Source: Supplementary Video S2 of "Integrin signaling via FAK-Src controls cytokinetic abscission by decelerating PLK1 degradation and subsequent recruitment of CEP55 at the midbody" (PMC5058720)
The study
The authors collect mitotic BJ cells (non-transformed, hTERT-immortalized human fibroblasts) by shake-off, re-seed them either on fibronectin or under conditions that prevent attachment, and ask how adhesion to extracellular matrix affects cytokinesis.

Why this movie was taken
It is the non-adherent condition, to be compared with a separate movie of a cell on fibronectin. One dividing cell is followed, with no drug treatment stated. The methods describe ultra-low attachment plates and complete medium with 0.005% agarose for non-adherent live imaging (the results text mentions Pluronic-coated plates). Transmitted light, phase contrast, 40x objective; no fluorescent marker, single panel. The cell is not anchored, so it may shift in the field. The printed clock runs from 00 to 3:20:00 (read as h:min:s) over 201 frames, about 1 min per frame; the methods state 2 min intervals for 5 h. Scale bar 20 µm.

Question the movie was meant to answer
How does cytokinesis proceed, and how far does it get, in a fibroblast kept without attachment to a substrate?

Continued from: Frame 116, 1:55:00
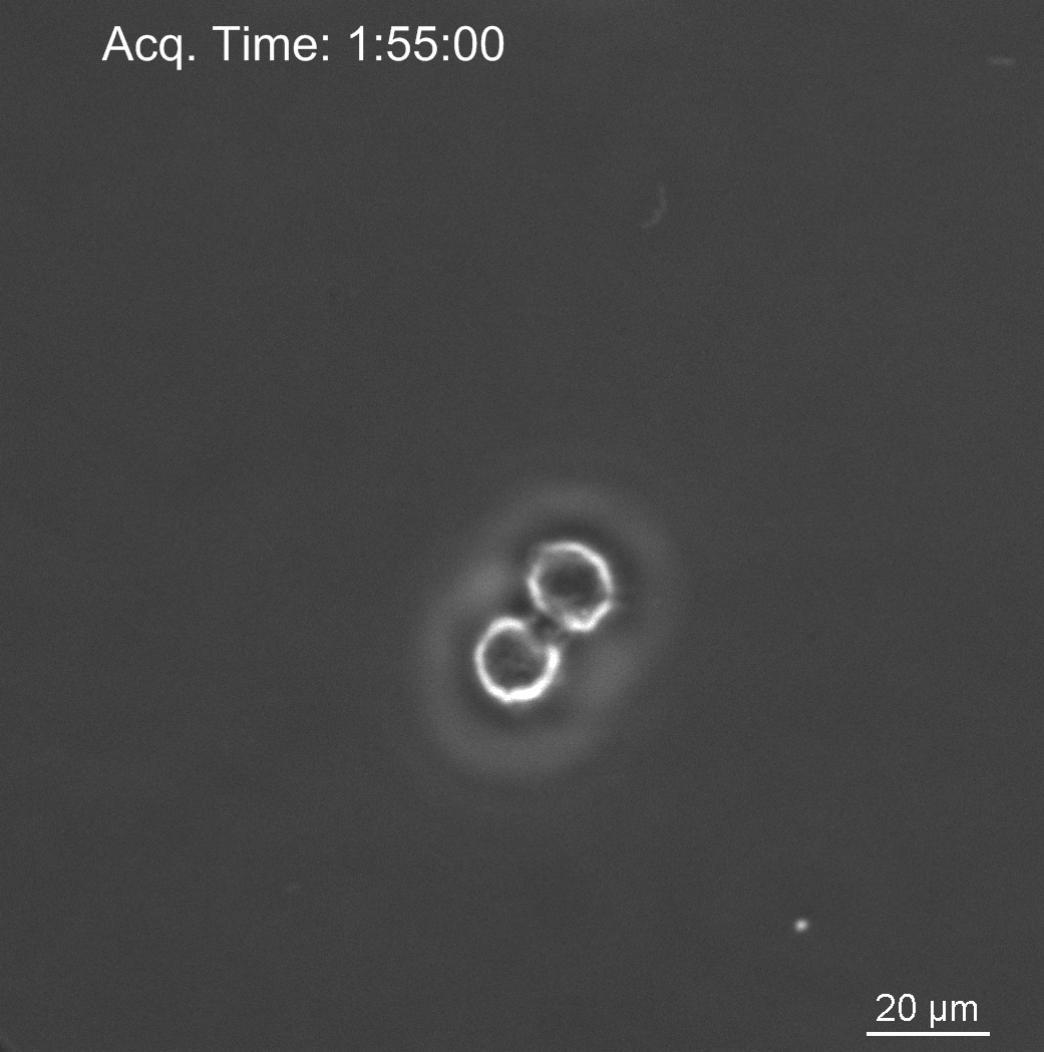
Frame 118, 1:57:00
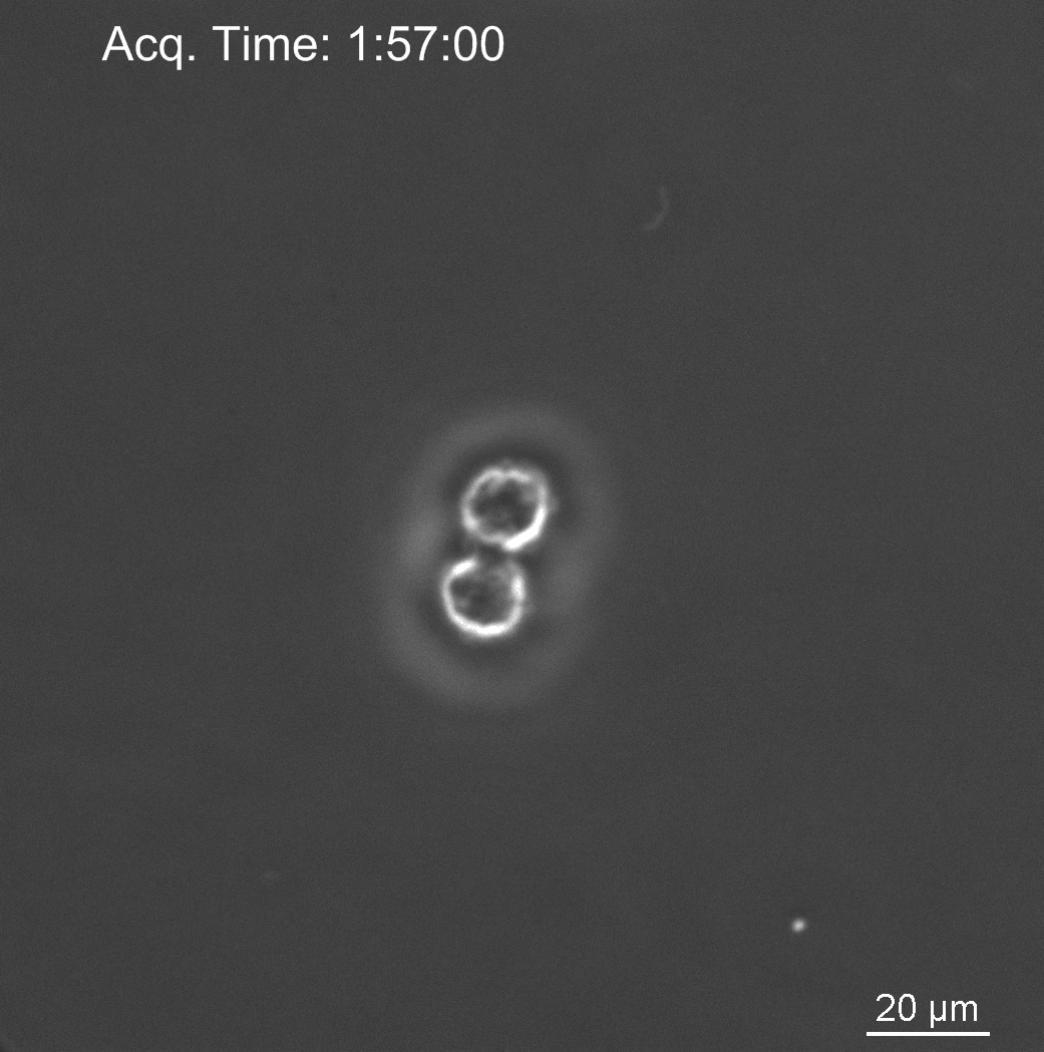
The daughters remain held at the same late stage of cytokinesis, and the link between them again survives movement. The pair drifts about 14 µm and, mostly in the last minute, turns by roughly 20 degrees, yet the centres stay about 14 to 15 µm apart. The same daughter's rim is interrupted where it faces its sister in all three frames, and the gap turns with the pair. That makes a real neck of a few micrometres more likely than a chance effect of tilt, though it does not prove that cytoplasm is still shared.

The cortex stays active: at 1:56 one daughter points out a corner on the side away from the junction, and by 1:57 it has mostly rounded up again. This is probably a brief bleb or ruffle that finds nothing to grip. Such short-lived activity, without anchorage, shows no sign of stretching the neck, and neither abscission nor regression is visible.

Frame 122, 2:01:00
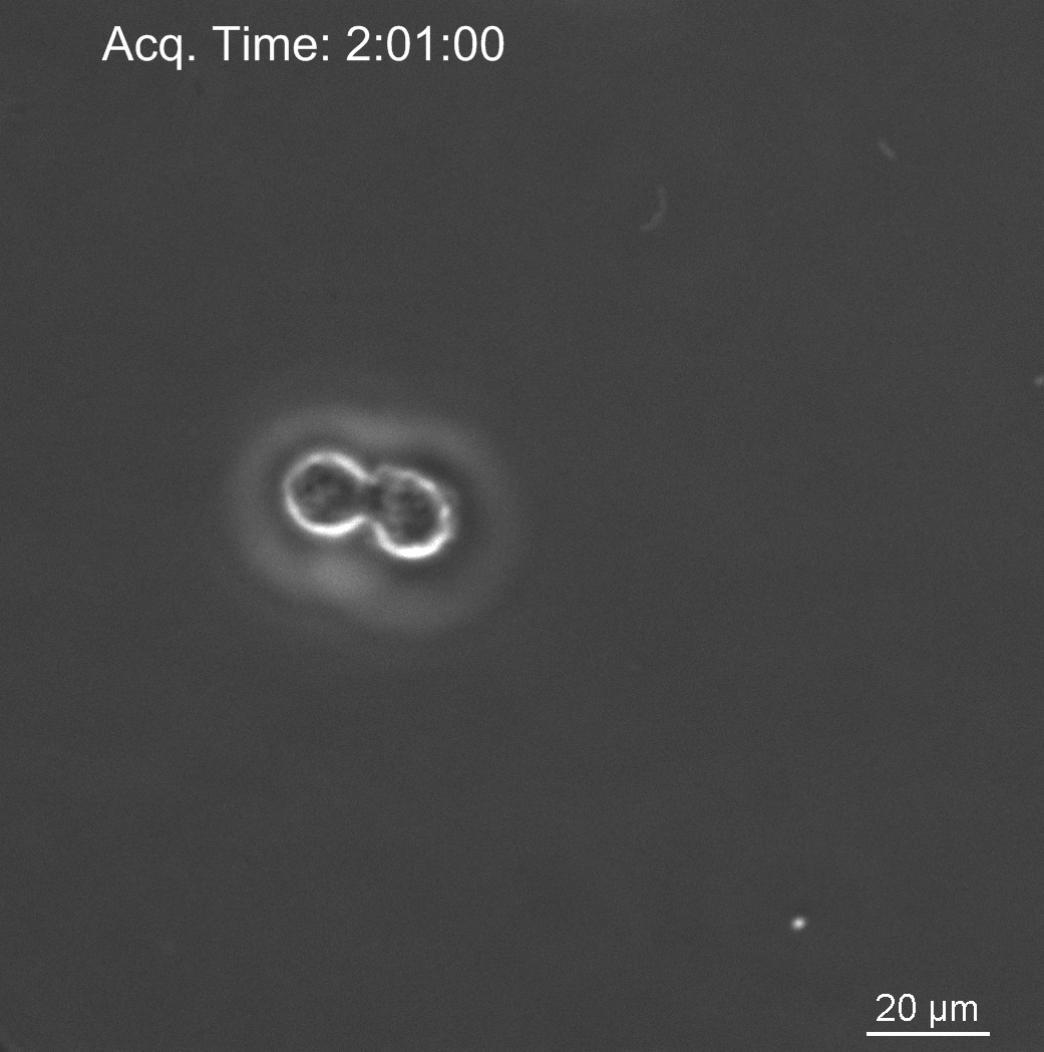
The two halves again look joined by an open furrow. From 1:58 to 2:01 the neck is about 6 to 7 µm wide in four consecutive frames, up from about 5 to 6 µm at 1:57, and its sides run into both outlines. The neck stays visible as the pair makes about a quarter turn in the last minute, with the centres still about 14 to 15 µm apart, so tilt is a poor explanation for it. This strengthens the case for shared cytoplasm made at 1:17, although faint lines at the neck's ends at 2:00 leave it unproven, and a midbody inside the neck would not be visible.

The furrow may have relaxed since the roughly 4 to 5 µm neck at 1:55, probably because its cortex or midzone is poorly stabilised, or the turning pair may be showing a different side of a neck that is not round. The halves are not merging.

A pointed protrusion at 1:58 is gone by 1:59, when a small bulge sits beside the junction. Such blebbing could shift pressure and strain the neck, or partly fill the notch and make the neck look wider, but this link is a guess.

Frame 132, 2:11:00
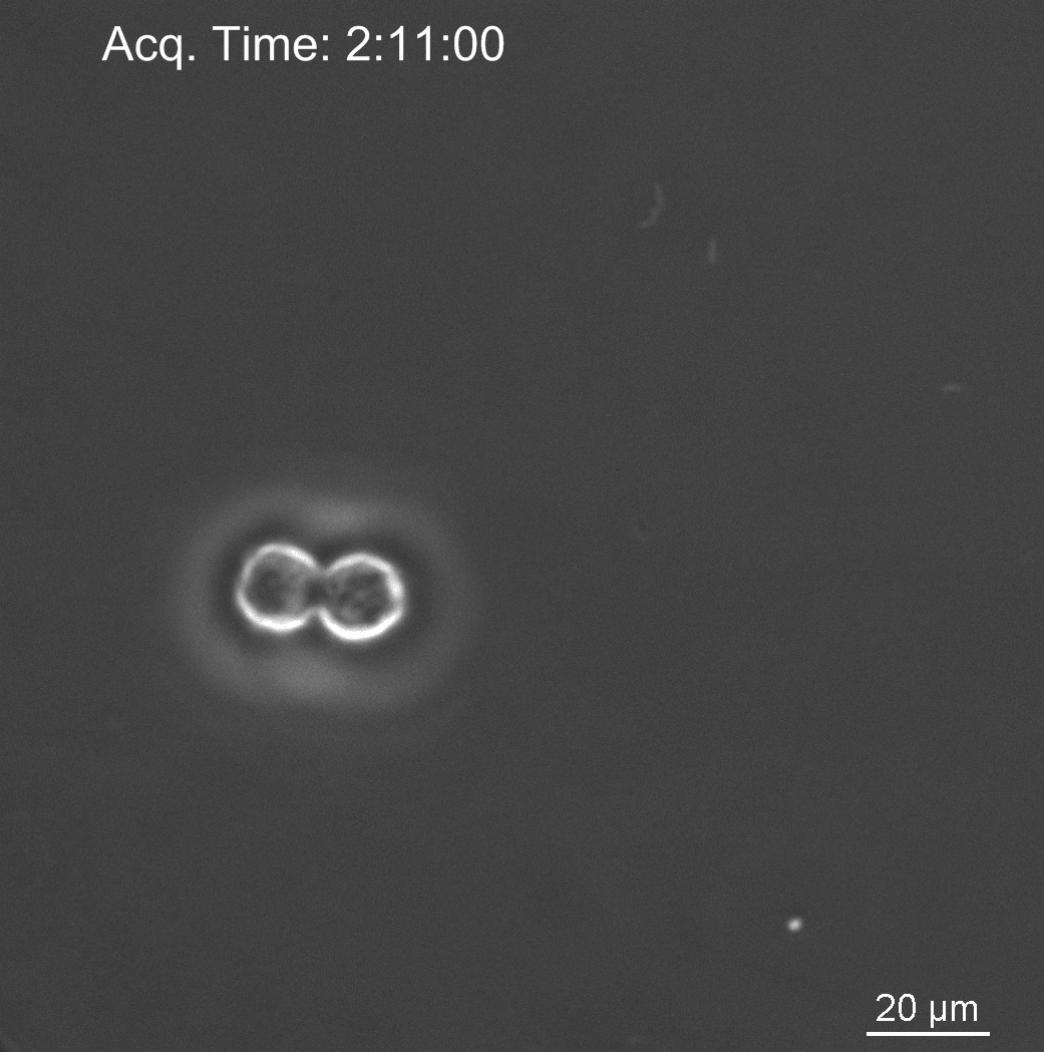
The half-finished furrow opens and narrows again instead of committing to either outcome. The neck is about 7 to 7.5 µm wide from 2:03 to 2:05 and about 8 µm at 2:06 and 2:07, where one half's cytoplasm seems to run straight into the other. By 2:08 it is back to about 6 µm between two round daughters, and it stays near that to 2:11. The opening therefore lasts only a few minutes and is not progressive.

The widest views coincide with activity beside the furrow: a thin spike at 2:06 and a cluster of small knobby projections at 2:07, both gone by 2:08. Cortical pressure may push a weak furrow open, or the protruding membrane may simply fill the notch and make the neck look wider. The centres are about 13 µm apart at 2:06 and 15 µm at 2:07, so tilt alone explains the pair of wide views poorly. Whether a midbody lies in this neck cannot be judged.

Pointed protrusions also appear at one daughter's outer pole (2:04) and at its sister's outer pole (2:08), and are gone by 2:11. Their thin tips suggest brief actin-driven spikes or ruffles more than round blebs. Without attachment they generate no lasting pull, and neither abscission nor fusion into one sphere occurs.

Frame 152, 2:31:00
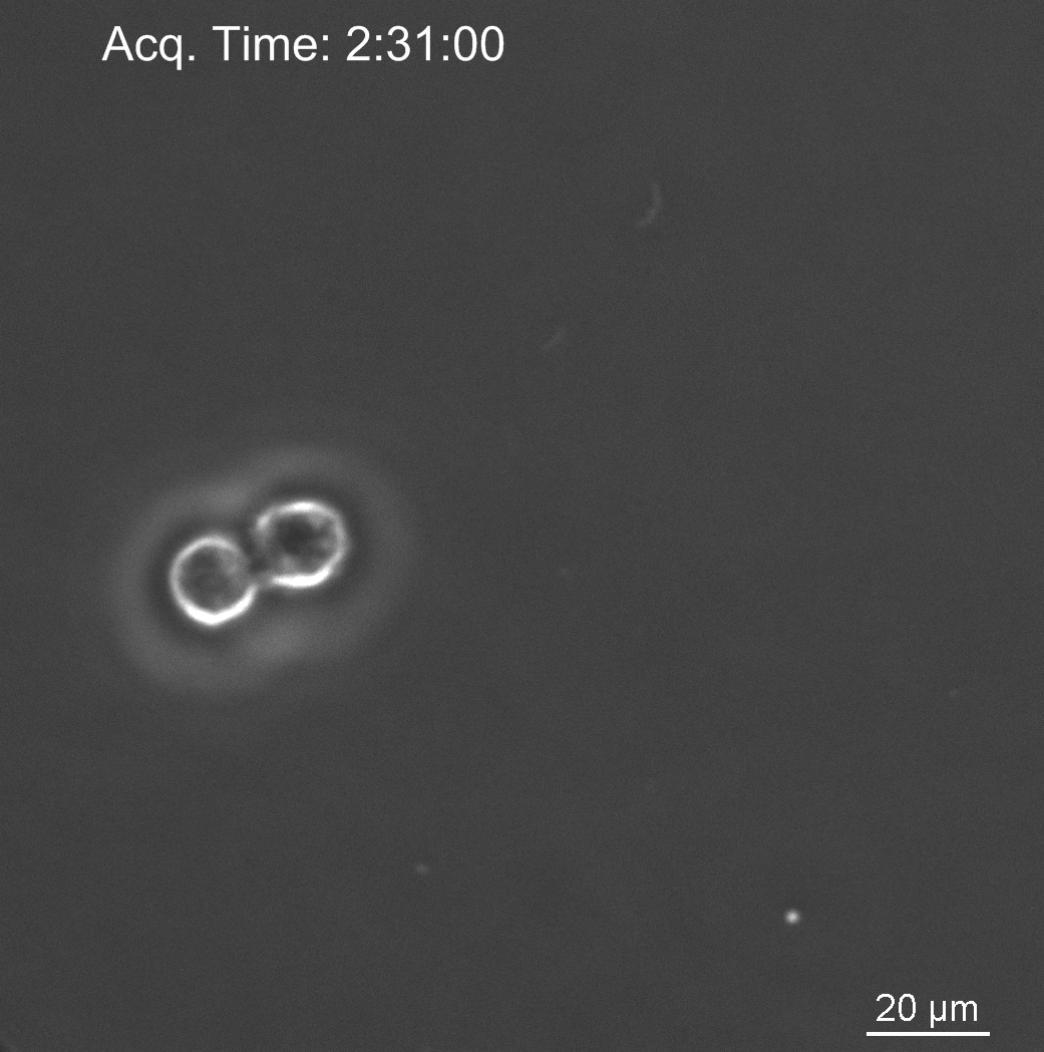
Cytokinesis remains arrested with a narrowed but unsevered furrow two and a half hours into the recording. A neck stays visible in nearly every view while the pair's axis rocks back and forth through some 30 to 60 degrees, so the halves are physically joined and not merely touching. The neck is about 6 to 7 µm wide for most of this time. It widens to about 8 µm at 2:24 to 2:26 and then closes back to about 6 µm by 2:28 to 2:30, looking narrower still at 2:31. The daughters' centres move from about 13 µm apart at 2:11 to 15 µm at 2:31, which could be mild lengthening or a flatter view of the pair.

The cortex remains lively: a thin spike and a small bump at 2:14, a corner beside the furrow at 2:18 and another spike at 2:28 are all gone soon after. Around the wider views the halves first lengthen (2:24), and then small bulges appear beside the furrow (2:26 and 2:27), as they did at 2:07. Uneven cortical contraction may strain the furrow, or the bulges may only fill the notch.

The actin machinery is evidently working. Probably what is missing is anchorage to turn this activity into traction on the neck, though absent adhesion signalling to the abscission machinery remains equally possible.

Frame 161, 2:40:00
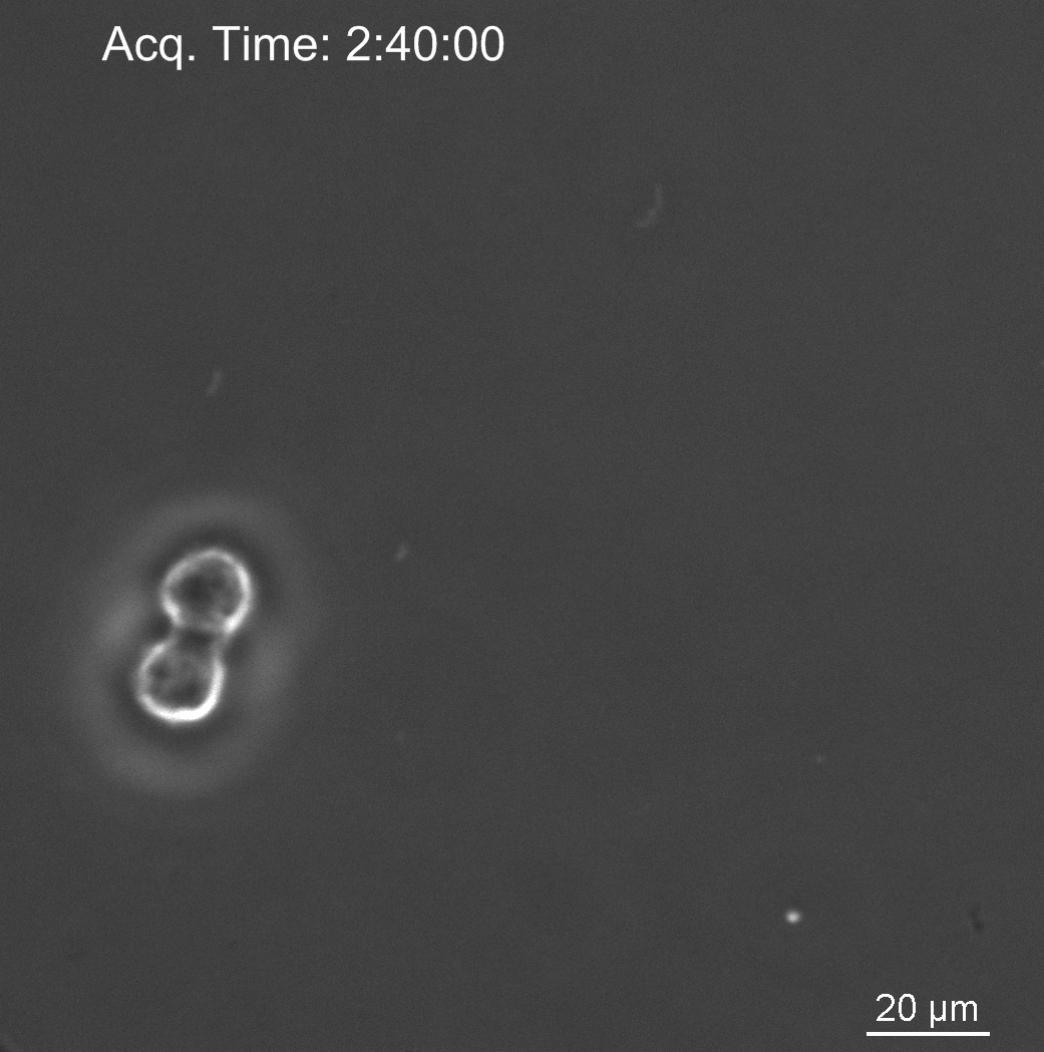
The furrow appears to open again, so the narrowing at 2:31 was not a step toward abscission. The daughters meet at a narrow junction about 3 to 4 µm wide at 2:32 and sit close together through 2:36. From 2:37 the connection broadens, and by 2:40 a neck some 7 to 8 µm wide joins them. The centres stay about 15 µm apart at both ends, so end-on tilt explains this poorly. However, the pair turns by roughly 60 degrees, and rolling could reveal the broad side of a flattened neck. Faint lines at the neck's ends also leave shared cytoplasm unproven.

A small spike at one outer pole (2:32) and bumps beside the junction (2:34 to 2:37) have largely gone by 2:40. The bulging near the junction just precedes the wider views, so cortical pressure or uneven actomyosin tension may have pushed a weakly stabilised furrow open, though this is a guess. The neck is neither cut nor pulled thin, and the halves do not merge.

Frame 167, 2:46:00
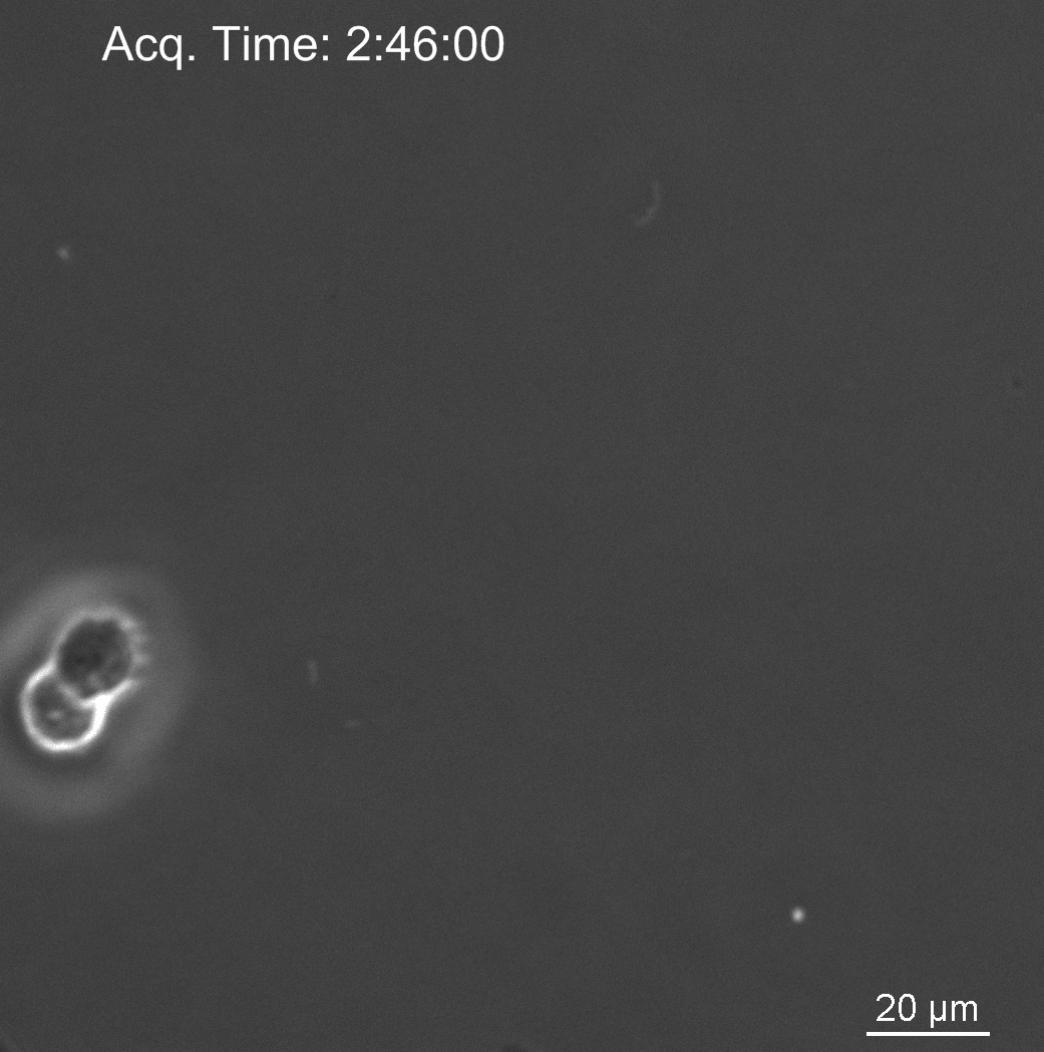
The furrow looks open for several minutes, so the halves may still form one cell. From 2:40 to 2:45 a neck about 7.5 to 8.5 µm wide joins them in every frame while the pair turns by roughly 30 degrees. By 2:44 and 2:45 its sides run smoothly into both outlines and granular cytoplasm seems to fill it, with no line crossing. That fits a furrow held partly open, with ring tension too weak to close it but enough to prevent full regression.

The smoothest views need caution, because the centres draw in from about 15 µm apart at 2:40 to 13.5 µm at 2:45. The pair is probably already tipping toward the viewer, which would blend one half's outline into the other's. The width at 2:40 to 2:42, with the spacing still near 15 µm, is the safer evidence.

At 2:46 the centres appear only about 9 to 10 µm apart and one half overlaps its sister. A sudden tip out of the focal plane explains this better than merging, because the overlapping half is darker and its sister's outline stays round. The edge now between them therefore does not show a completed division. Fine projections fringe the overlapping half's outer side, probably small actin spikes or membrane folds brought into view by the tilt.

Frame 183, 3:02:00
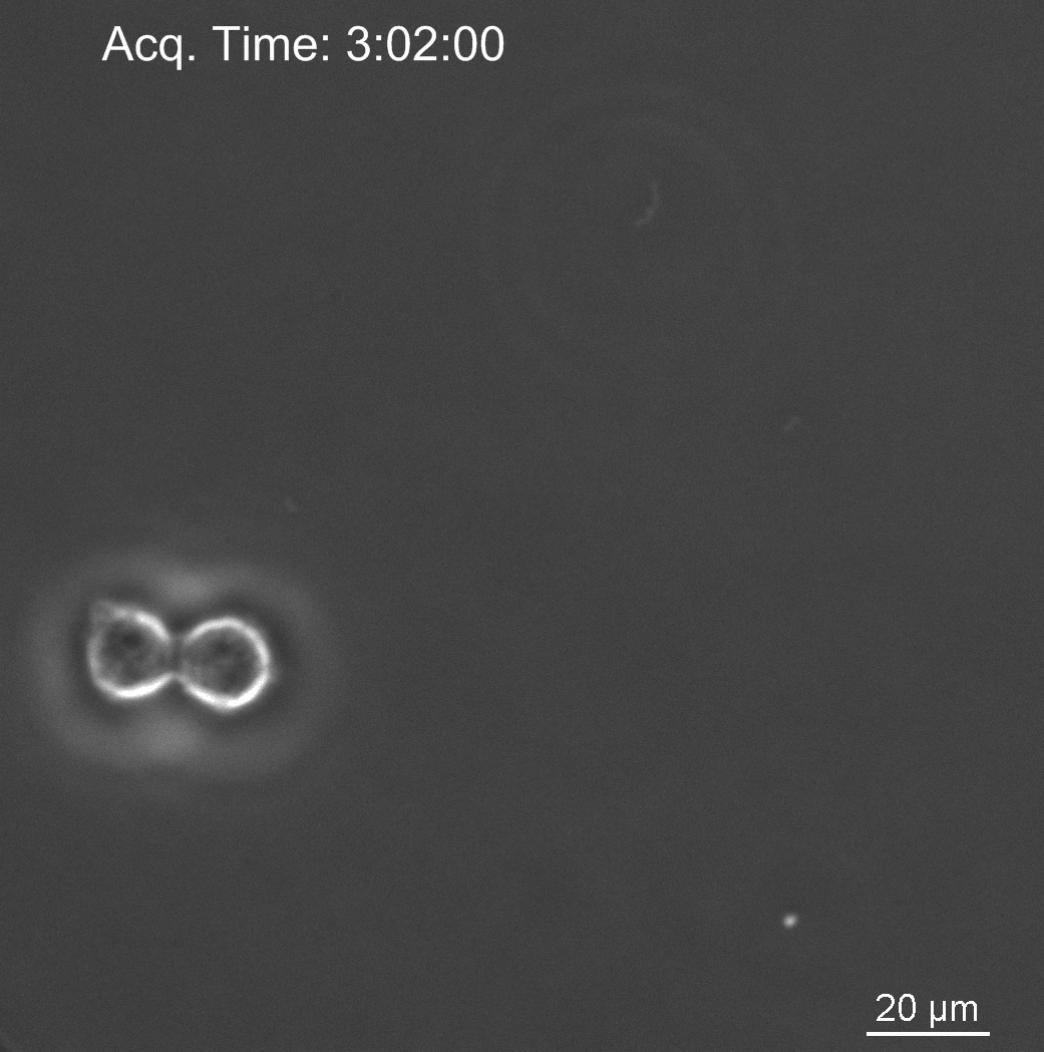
The wide view persists and then ends abruptly. By 2:49 the two round halves lie side by side, centres about 13 µm apart, which supports my reading of 2:46 as a tip out of focus and not merging. From 2:47 to 2:59 the neck looks about 8 to 9 µm wide in nearly every frame, the broadest sustained view so far, with cytoplasm apparently continuous at 2:51 and 2:54. Between 3:00 and 3:02 it drops to about 5 to 6 µm.

The centres are only about 12 to 14 µm apart during the wide period, and spread back to about 15 µm just as the neck narrows. Width and spacing thus change together, as they would if the pair lay tilted and then settled flat, so tilt probably accounts for much of the change. Real relaxation with renewed constriction remains possible, because the neck had already broadened before 2:44 with the spacing near 15 µm. Faint lines at the neck's ends leave shared cytoplasm unproven.

Fine spikes appear beside the furrow at 2:51 and at both outer poles at 2:54, probably actin-driven; most soon retract, and one daughter shows a new corner at 3:02. With nothing to grip, they bring no spreading, and the link remains uncut past three hours.

